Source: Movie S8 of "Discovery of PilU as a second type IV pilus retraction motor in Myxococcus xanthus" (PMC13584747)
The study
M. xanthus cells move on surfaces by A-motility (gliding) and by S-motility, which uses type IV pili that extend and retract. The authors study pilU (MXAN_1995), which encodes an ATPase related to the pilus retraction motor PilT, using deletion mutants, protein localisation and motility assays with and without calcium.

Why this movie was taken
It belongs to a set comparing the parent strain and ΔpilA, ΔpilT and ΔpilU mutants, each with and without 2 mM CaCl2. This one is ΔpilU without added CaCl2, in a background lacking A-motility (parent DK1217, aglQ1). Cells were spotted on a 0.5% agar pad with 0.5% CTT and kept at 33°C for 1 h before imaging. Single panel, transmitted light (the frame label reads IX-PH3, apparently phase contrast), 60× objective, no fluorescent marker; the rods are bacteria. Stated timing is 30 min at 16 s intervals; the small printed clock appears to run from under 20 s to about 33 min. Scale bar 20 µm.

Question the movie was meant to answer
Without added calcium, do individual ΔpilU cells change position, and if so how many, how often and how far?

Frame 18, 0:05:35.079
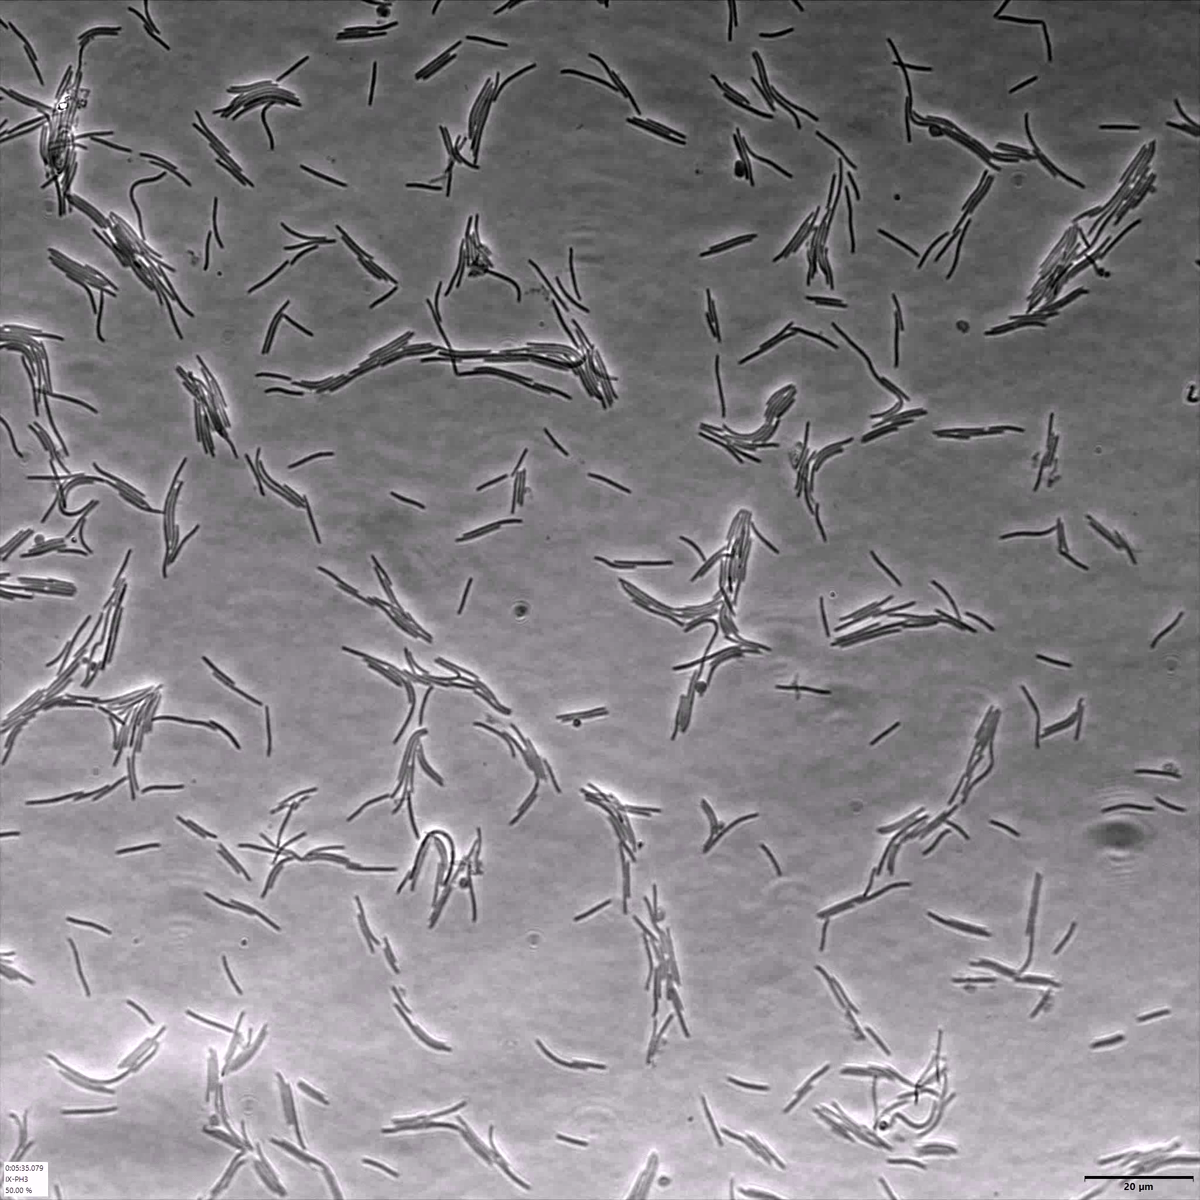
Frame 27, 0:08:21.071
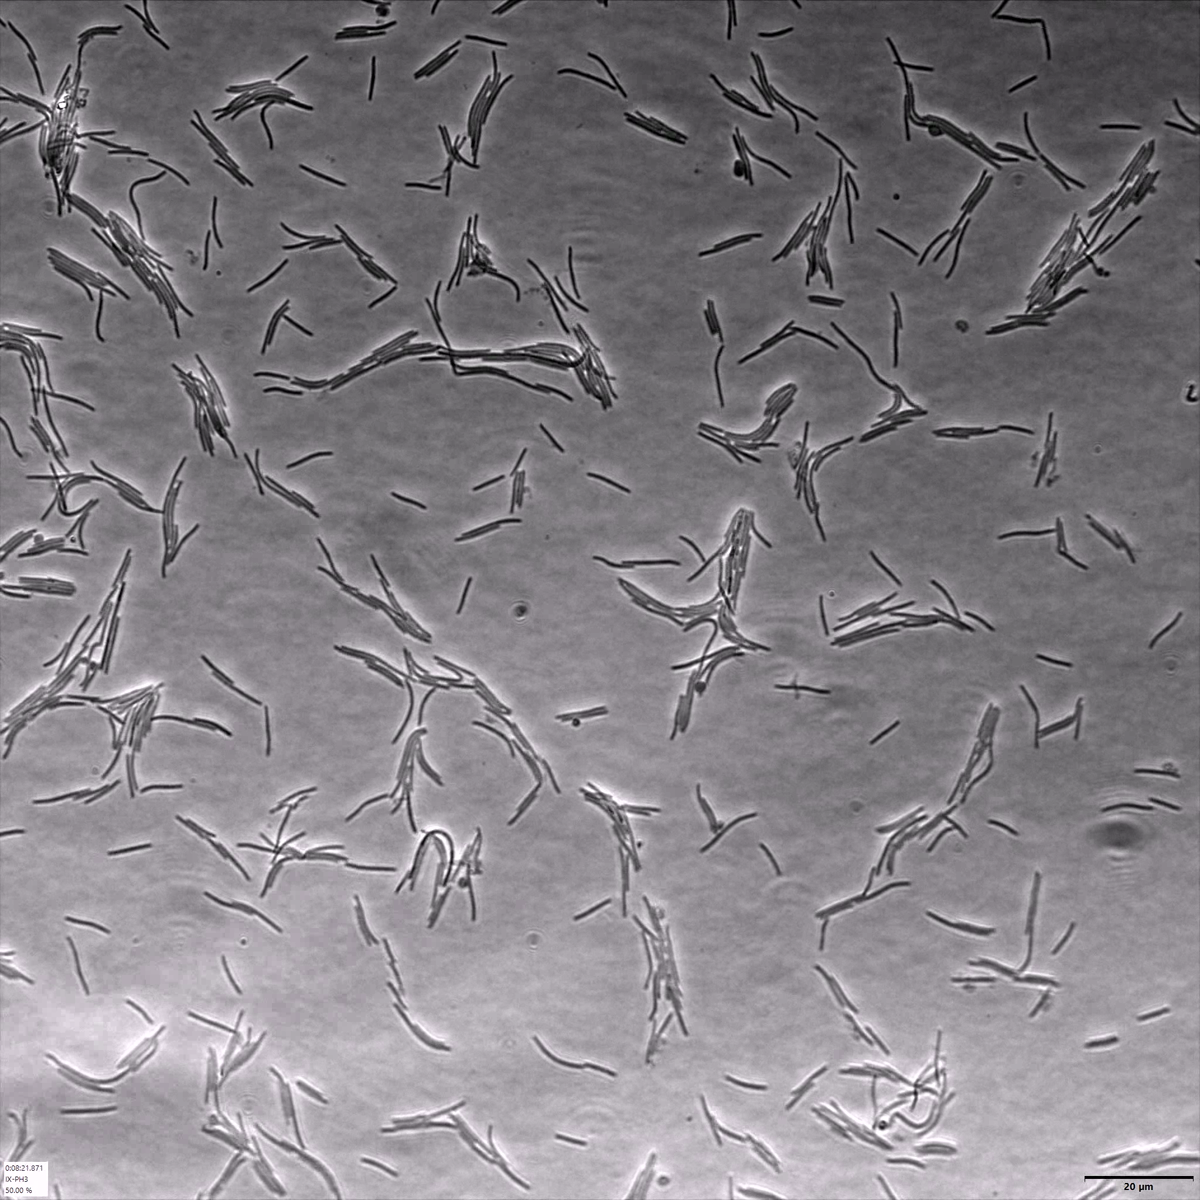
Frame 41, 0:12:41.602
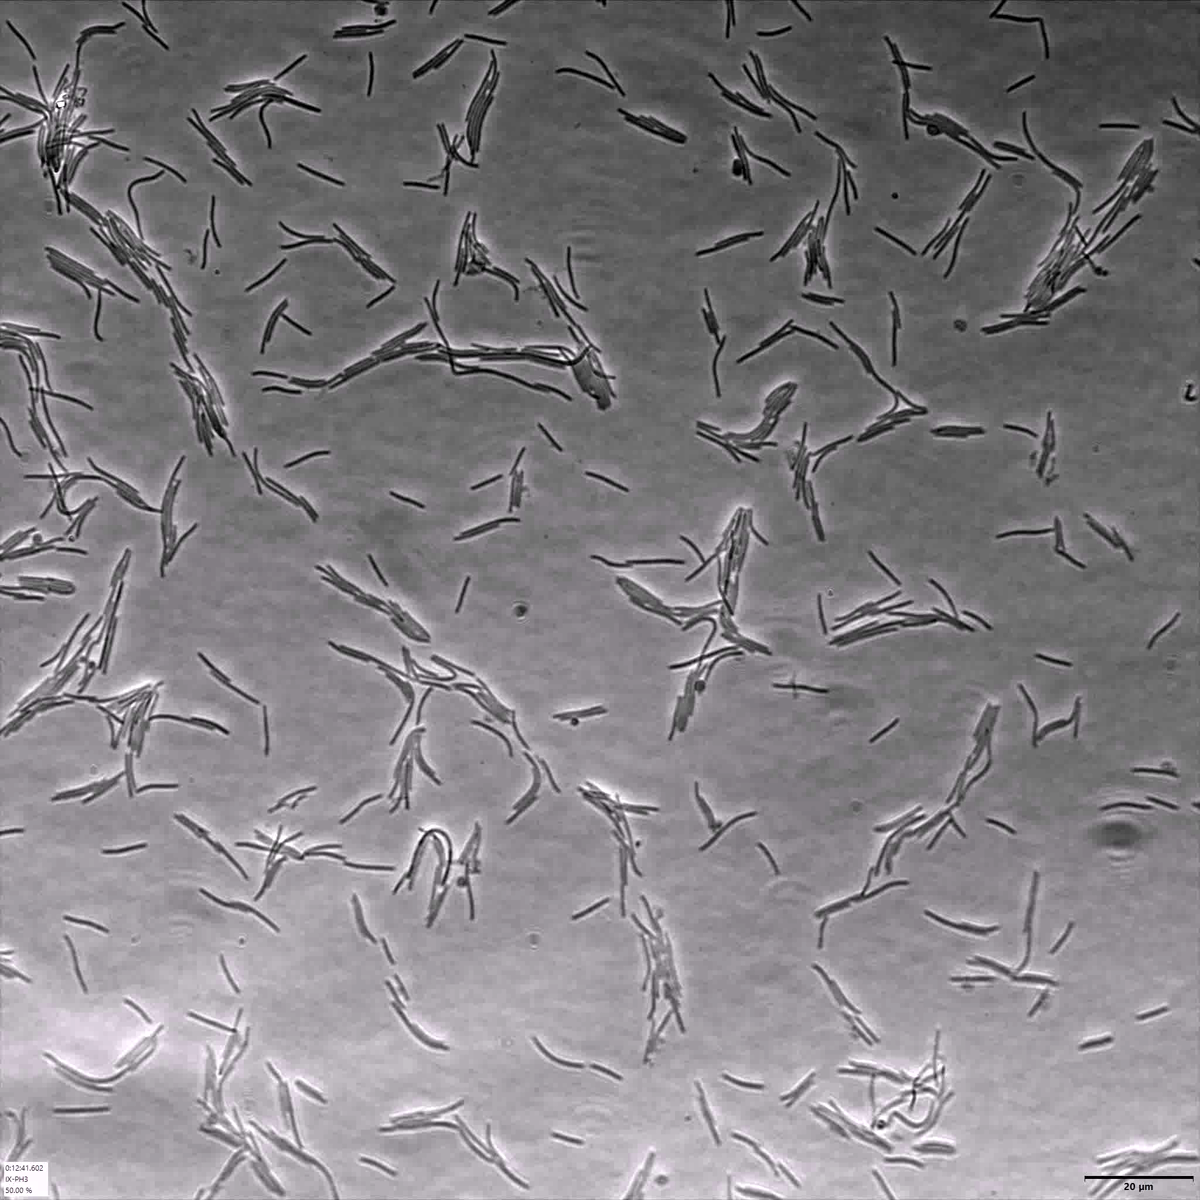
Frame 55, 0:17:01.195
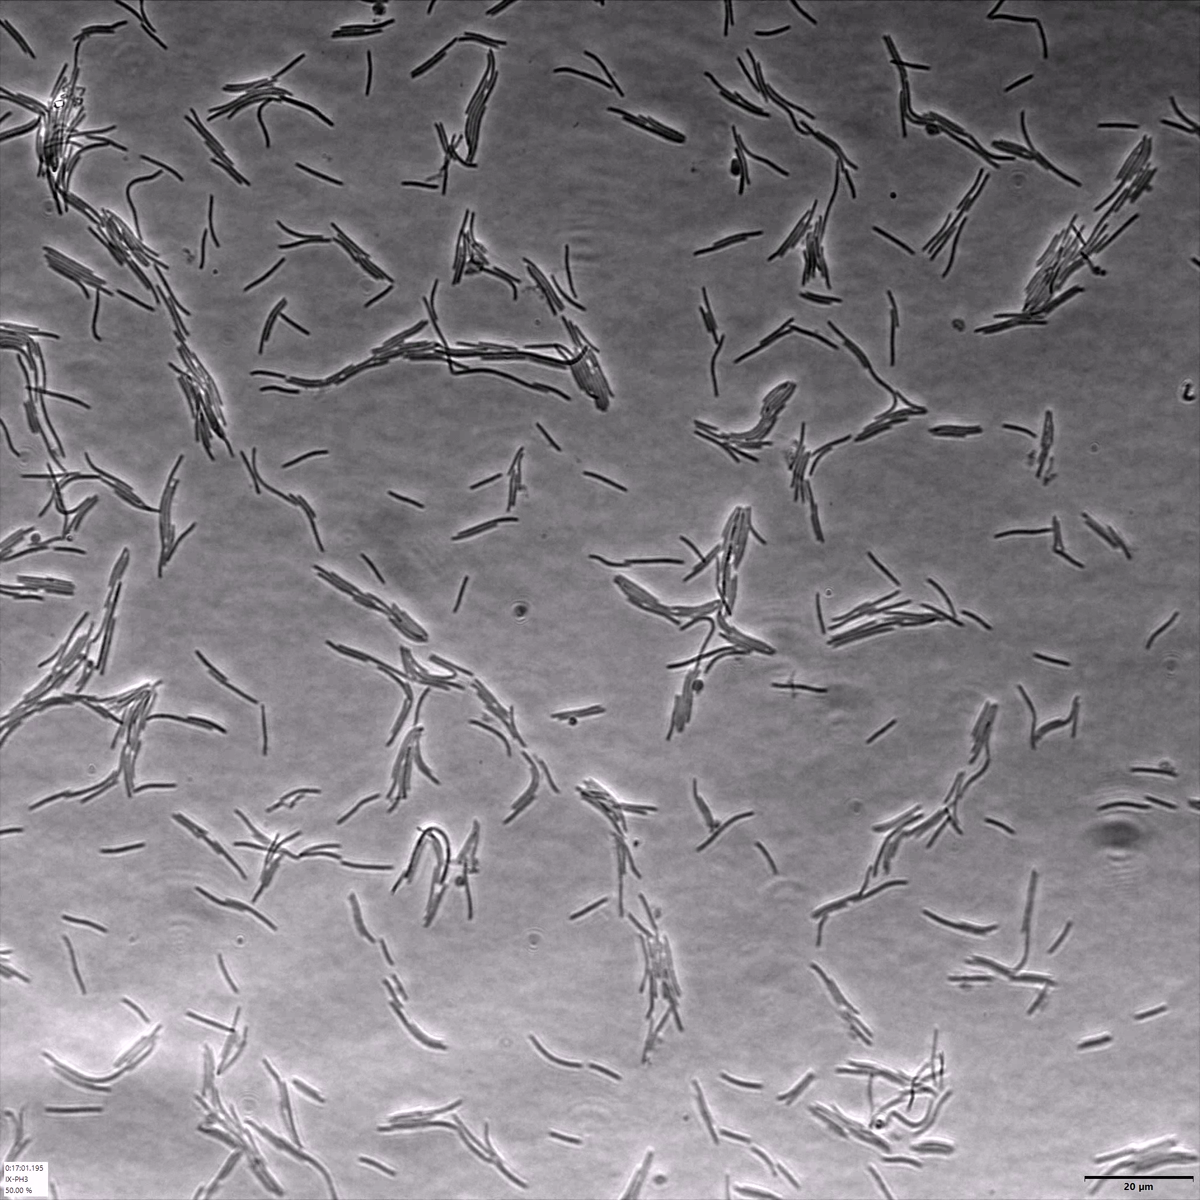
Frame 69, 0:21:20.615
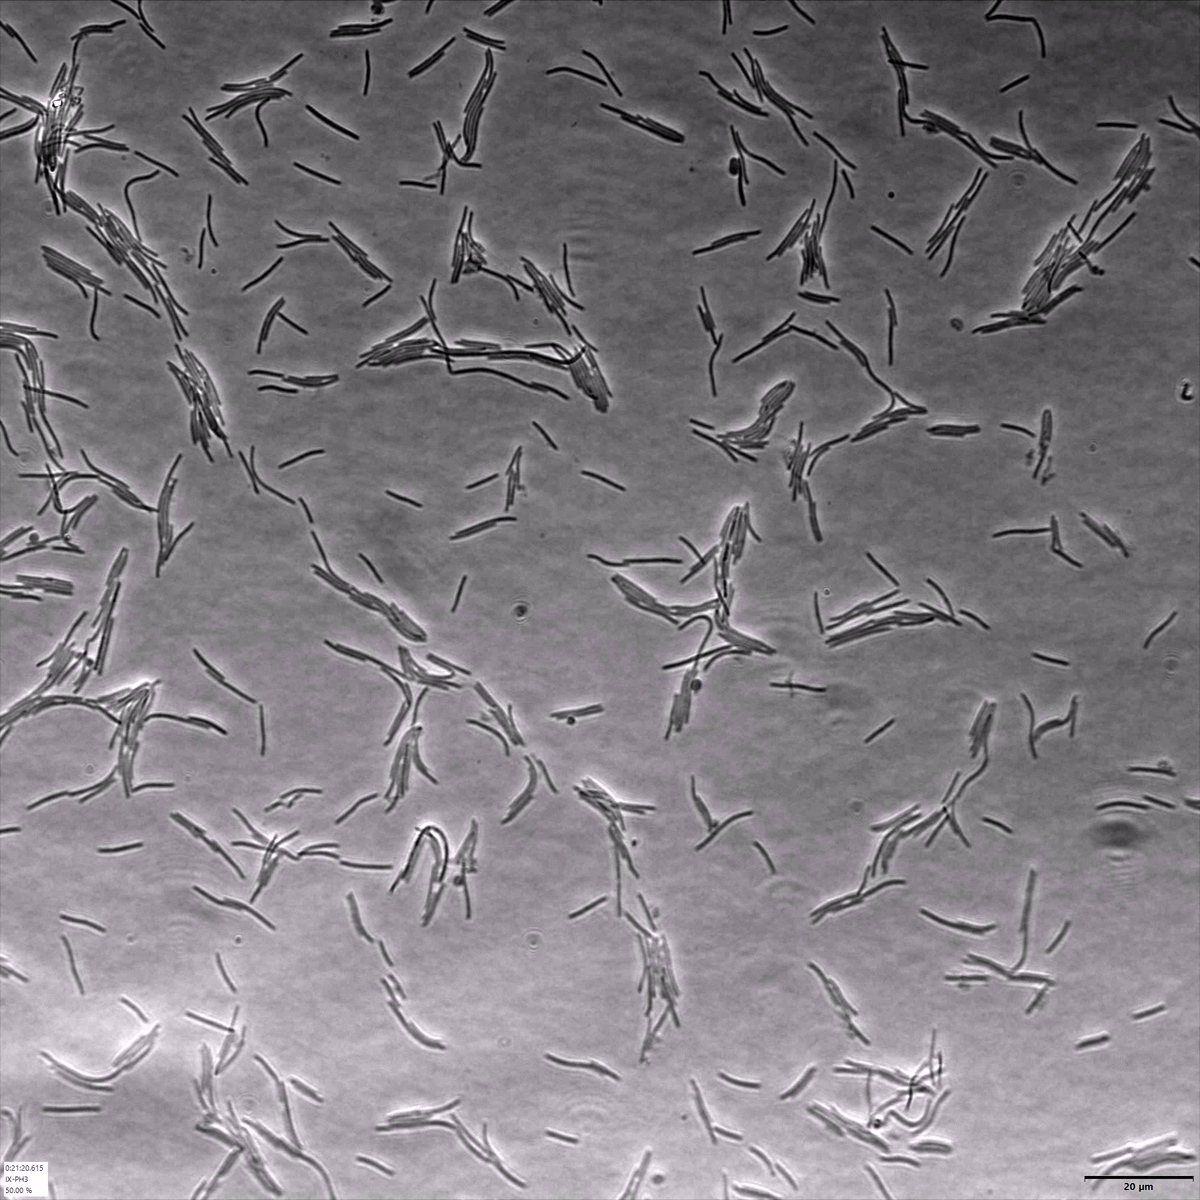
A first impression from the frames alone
Three rods in succession leave one ΔpilU group and cross the same stretch of agar to the same bundle. Seen: one rod crosses the gap by about frame 27, a second creeps along the same line and arrives by frame 69, and a third follows and enters the bundle by frame 95, leaving open agar behind. One-way traffic along one path in a strain where most isolated rods stay still suggests that the first cell changes the surface for the later ones. Known: M. xanthus follows trails, and exopolysaccharide can trigger pilus retraction. Inference: deposited matrix, or matrix strung between the groups, may act as a local permissive track when PilU is missing. The two bundles were already aligned, which also limits the possible routes.

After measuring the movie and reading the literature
Three bacteria cross one gap in turn
Without added calcium, three Myxococcus cells lacking PilU crossed the same 12-micrometre gap one after another, two of them in a nearly continuous chain, and this single case gives no evidence that the first cell laid a track for the others.

The deciding test is missing. Crossing rates on used and unused gaps of equal length were not compared, and my pixel-level substitute failed its control: non-motile strains scored higher than motile ones. Matrix and pili are invisible here. What follows is one gap in one movie.

The described event is real. Three of three rods leave the lower end of one ΔpilU chain and enter the same end of the next bundle. The first tip sets out at frame 12 and reaches the target at frames 21-22. The second creeps from frame 41 and touches at frames 61-64. The third leaves at about frames 65-73, and the gap is clear only near frame 106. Drift was removed to within 0.2-1.8 px. Among 22 patches that were empty at both ends of the movie but occupied between, this was the largest. Two details weaken the wording. A tip already in the gap at frame 1 withdrew by frame 4, and rods 2 and 3 ran so close together that 4 of 6 path positions record two passages, not three.

The idea that the first rod changed the surface is not supported, though not excluded. Rod 2 stayed joined to donor-side rods until it touched the target, and rod 3 followed 2-9 px behind it or in contact. Rod 1 covered at least 9 of the 12 um. Later rods were slower (3.9, 1.4 and 0.85 um/min, single values at different ends). Lines that differ by half a micrometre at the exit meet at the bundle end, as expected for a shared destination or a shared track.

Some measurements go against my own reading. Rod 1 was briefly free of both groups and set out with 12 um to go, so touch alone is not enough for it. With calcium, a ΔpilU rod moved over open agar with no group ahead.

Elsewhere in this movie one rod crossed other agar to a neighbouring streak, and two other group pairs exchanged rods. In the parent without calcium 126 of 221 patches were revisited; in ΔpilU with calcium, 0 of 6; ΔpilT and ΔpilA had no patches, one movie each. Repeated use of a stretch of agar is therefore not peculiar to loss of PilU.

The source paper counts moving cells, about 55% without calcium and 10% with it, and the passages read do not mention paths. Fig 6 could not be shown. Abstracts, not opened, already state that S-motility needs close neighbours and that matrix on cells or on the surface may anchor pili. The likely reading is ordinary close-range S-motility in a new mutant.

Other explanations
1) Track laid by the first rod, ~15%. For: lines within ~0.5 um; three rods; the source paper says DeltapilU makes EPS. Against: the two later rods were slower (weak, n=1 each, different ends measured, rod 2 had companions attached); rods 2 and 3 were in a chain; one rod crossed other agar not seen used (f43-92). Not excluded.
2) Matrix strand or liquid film present before recording, ~12%. For: aligned groups; a tip in the gap at f1. Against: nothing visible in phase. Not testable without stain.
3) Passive pull, pushing by growth or pad drift, ~7%. Against: nearby isolated rods stay put; zero transit patches in 2 of 2 non-motile movies measured.
4) Drift, splice or compression artefact, <1%: rods followed frame by frame, smooth drift.

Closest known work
Only paper opened: PMC13584747 (source). Same movie and the finding that more DeltapilU cells move without calcium; left over is the description of one gap crossed by three rods.
Not opened, abstracts only: PMC4319316, EPS on a neighbour or deposited on the surface is proposed to anchor pili and trigger retraction, the same two mechanisms, no pilU. PMC4928896, S-motility needs close neighbours and EPS. PMC4881031, stigmergy in M. xanthus surface migration, the trail idea in another setting. PMC2230681, pili contact and slime trails in modelled swarms. PMC4731782, pili and EPS in single cells in methylcellulose.

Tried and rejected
Pixel-level re-entry of used against never-used agar at matched distance to the nearest cell: ratio 12-139 here, which taken alone would favour a track, but 347-6925 in DeltapilA and 647-4673 in DeltapilT, where nothing crosses, so flicker and jitter dominate; neither for nor against. 
Automated rod 1 tail speed (-6.81 um/min) is invalid because rod 2 entered the window. 
Visit counts use a fixed threshold and also count sideways shifts, so they rank sites only; they undercount this gap because rods 2 and 3 touch. 
Matched gap-by-gap crossing rates were not done.

